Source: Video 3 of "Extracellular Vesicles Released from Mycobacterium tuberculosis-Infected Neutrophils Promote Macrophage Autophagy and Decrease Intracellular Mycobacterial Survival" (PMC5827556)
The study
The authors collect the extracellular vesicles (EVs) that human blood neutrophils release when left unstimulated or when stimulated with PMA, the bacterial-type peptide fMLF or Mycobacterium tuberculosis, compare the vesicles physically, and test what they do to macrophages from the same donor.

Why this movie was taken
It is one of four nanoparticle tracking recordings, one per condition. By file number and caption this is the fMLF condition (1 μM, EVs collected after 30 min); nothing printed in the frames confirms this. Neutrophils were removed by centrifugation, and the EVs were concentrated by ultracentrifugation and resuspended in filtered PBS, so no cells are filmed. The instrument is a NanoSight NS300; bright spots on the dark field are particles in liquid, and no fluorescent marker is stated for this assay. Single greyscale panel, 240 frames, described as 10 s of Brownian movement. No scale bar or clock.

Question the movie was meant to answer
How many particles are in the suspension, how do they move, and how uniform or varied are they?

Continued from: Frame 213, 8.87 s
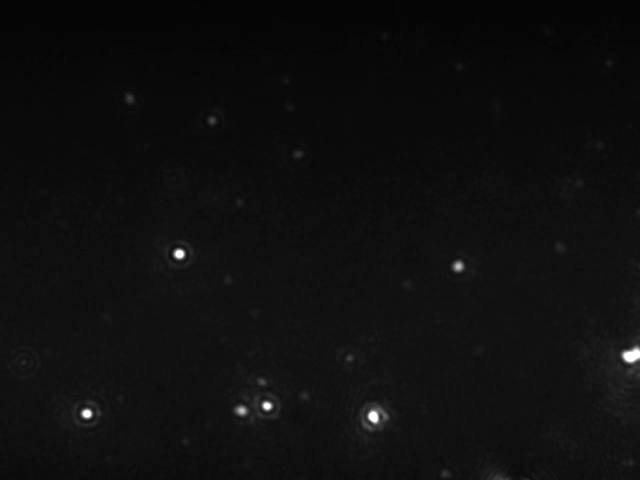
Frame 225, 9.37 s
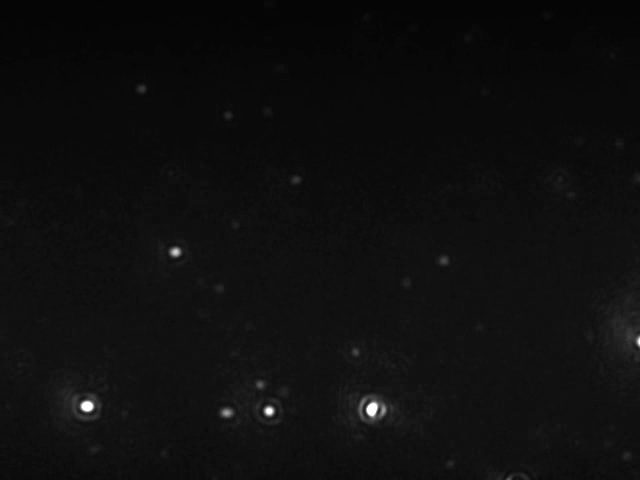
The vesicles' independent diffusion now separates the two neighbours I once thought might be bound. The compact particle and its left companion nearly double their spacing by 9.12 s, then stay well apart, so stable attachment is very unlikely. Faint stripes between them at 9.04 s are probably interfering scattered light, not a membrane tether. The upper-left two both move up and right while a medium neighbour goes down, which a uniform flow cannot explain.

The irregular vesicle or cluster keeps tumbling: it is a dim, curved patch at 9.04 s, intense and ringed at 9.21 s, then tilted and uneven. The fifth particle dims and recovers twice by 9.21 s, then dims again by 9.37 s while the irregular one is bright, so a flickering laser is unlikely.

The rightmost large particle is diffusing across the border of the sampled volume, and a ringed one, already straddling the lower edge as the interval opens, shows more of its core at times, as at 9.16 s. With only about five large scatterers in view, such exchanges noticeably alter their count although no vesicles are being made or lost.

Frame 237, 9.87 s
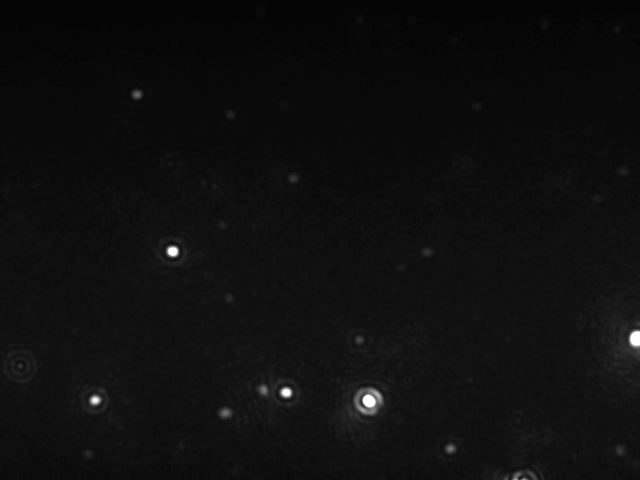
The vesicles keep diffusing independently to the end of the recording. The compact particle moves up and right, brushes past its upper companion around 9.62 s and has doubled that spacing by 9.79 s before drawing partly closer again, while its left companion barely moves and is left farther behind. That looks like a chance encounter, with no sign of binding or fusion.

The leftmost large vesicle or cluster is still tumbling: its long axis swings from vertical to horizontal by 9.62 s, and it then splits into two dim lobes, flares round at 9.79 s and weakens. A medium particle at the right flares at 9.54–9.62 s, then fades. Rotation or a brief depth shift could explain this, so medium particles also flicker. The rightmost large one diffuses back into view by 9.87 s, and the far-left rings sharpen.

Overall, this preparation is sparse and varied, with about five strong scatterers and a few dozen faint particles. Their sizes need calibrated tracks, and whether fMLF changed the release needs the unstimulated recording.

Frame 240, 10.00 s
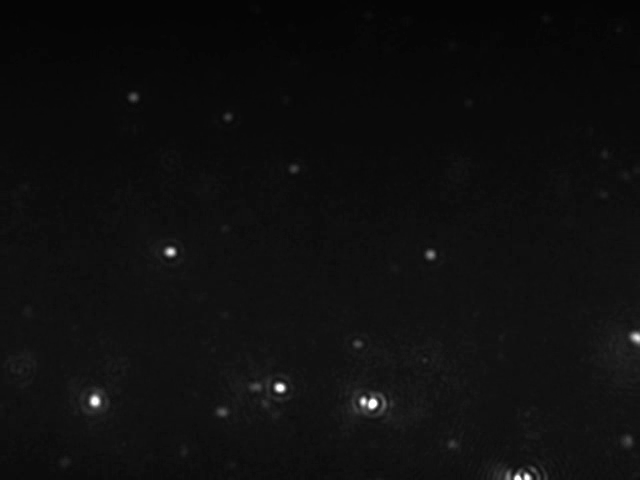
The vesicles are still diffusing and turning as the recording ends, and the irregular one beside the compact particle shows its asymmetry once more. It is a single intense, ringed spot at 9.87 s, stretches sideways at 9.92 s, looks nearly round at 9.96 s and by 10.00 s shows two unequal lobes, almost in place. Rotation of a doublet or cluster within about 0.1 s remains the best guess; the movie cannot resolve its membranes. The leftmost also changes from round to vertically elongated.

The compact particle and its upper companion both shift left, but over 0.13 s that is weak evidence for binding. One upper-left particle moves down while a medium neighbour moves up, as independent diffusion predicts. A faint smudge appears below the compact pair from 9.92 s, probably a small vesicle coming into focus.

At the lower edge, a large, two-lobed scatterer shows more strongly, making my closing count of five strong scatterers closer to six, two of them cut by the borders.

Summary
Neutrophils stimulated with fMLF have already released these vesicles. From other work, neutrophil vesicles are mainly ectosomes budded from the plasma membrane, with some exosomes also reported (PMC9818892). With the cells removed, nothing is made or taken up, and water molecules drive the motion. From 0 to 10 s the particles wander on separate paths, and neighbours often move oppositely (1.26, 3.77, 7.91 s). Mean squared displacement grows nearly in proportion to time, as Brownian motion predicts. A slow upward drift lies underneath: each frame it adds only about a tenth of a large particle's random step, but all five large scatterers end higher. The unstimulated and PMA recordings drift in the same direction and faster, so this probably belongs to the chamber or stage, not the vesicles.

Several large scatterers repeatedly dim, flare and become two-lobed almost in place, out of step with one another, as tumbling irregular vesicles or clusters would. The one beside the compact particle is two-lobed at 6.78 s, intense at 8.41 s and two-lobed again at 10.00 s, and most of its brightness pattern changes within one or two frames. Close encounters end in separation (4.10, 6.78, 9.12 s), with no demonstrated lasting aggregation or fusion. Particles also cross the borders of the sampled volume (0.5, 7.62, 9.37 s).

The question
The movie answers it partly. The suspension is sparse: about five strong scatterers and two to three dozen faint ones are visible at 0.00 s, and about six strong ones at 10.00 s, two cut by the borders. Concentration needs the sampled volume and dilution. Faint vesicles are undercounted, and about half of the moderately bright or brighter ones lie in the quarter of the field with the brightest background, probably where the beam is strongest. At one brightness cut-off the unstimulated recording shows more spots per frame (about 24 against 14 here), and the M. tuberculosis one about 80. The fMLF movie alone therefore gives no sign of increased release, but differing background and unknown dilution prevent a real comparison.

Movement is answered best: mainly independent diffusion. After drift correction, the leftmost, rightmost and irregular scatterers diffuse about a third as fast as the compact and fifth particles, and most faint ones are as fast or faster. That implies roughly threefold differences in diameter. The population is thus varied in size and probably in shape (6.78, 8.41 s). Brightness alone would mislead, because depth, rotation and illumination alter it. Absolute sizes require a calibrated scale.

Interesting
1. Several strong scatterers flicker and look two-lobed, and the three clearest cases diffuse slowest. They could be vesicle doublets, irregular ectosomes or clusters formed during ultracentrifugation, which can aggregate vesicles (PMC6459479). I am fairly confident about rotation and larger size, but not about structure. Cryo-electron microscopy, and comparing gentle size-exclusion isolation with pelleting, would test this.

2. The compact particle usually stays bright and round, yet it diffuses almost as fast as the faint ones. It may be a denser, near-spherical vesicle or a protein-rich particle, or simply lie in stronger light. Confidence is low, because saturation hides changes and this is one particle. Detergent treatment, membrane dye and fluorescent tracking of annexin V or CD11b would separate membrane vesicles from protein aggregates.

3. Particles meet repeatedly without demonstrated attachment, notably the compact one and its left companion (8.41–9.12 s); its upper companion touches at 9.62 s, separates, but is still nearby at 10.00 s. Vesicle surfaces may repel each other or lack bridging factors in PBS. Confidence is low, because encounters may occur at different depths. Three-dimensional tracking with calcium, plasma or integrin-blocking antibodies would test whether sticking depends on surroundings.

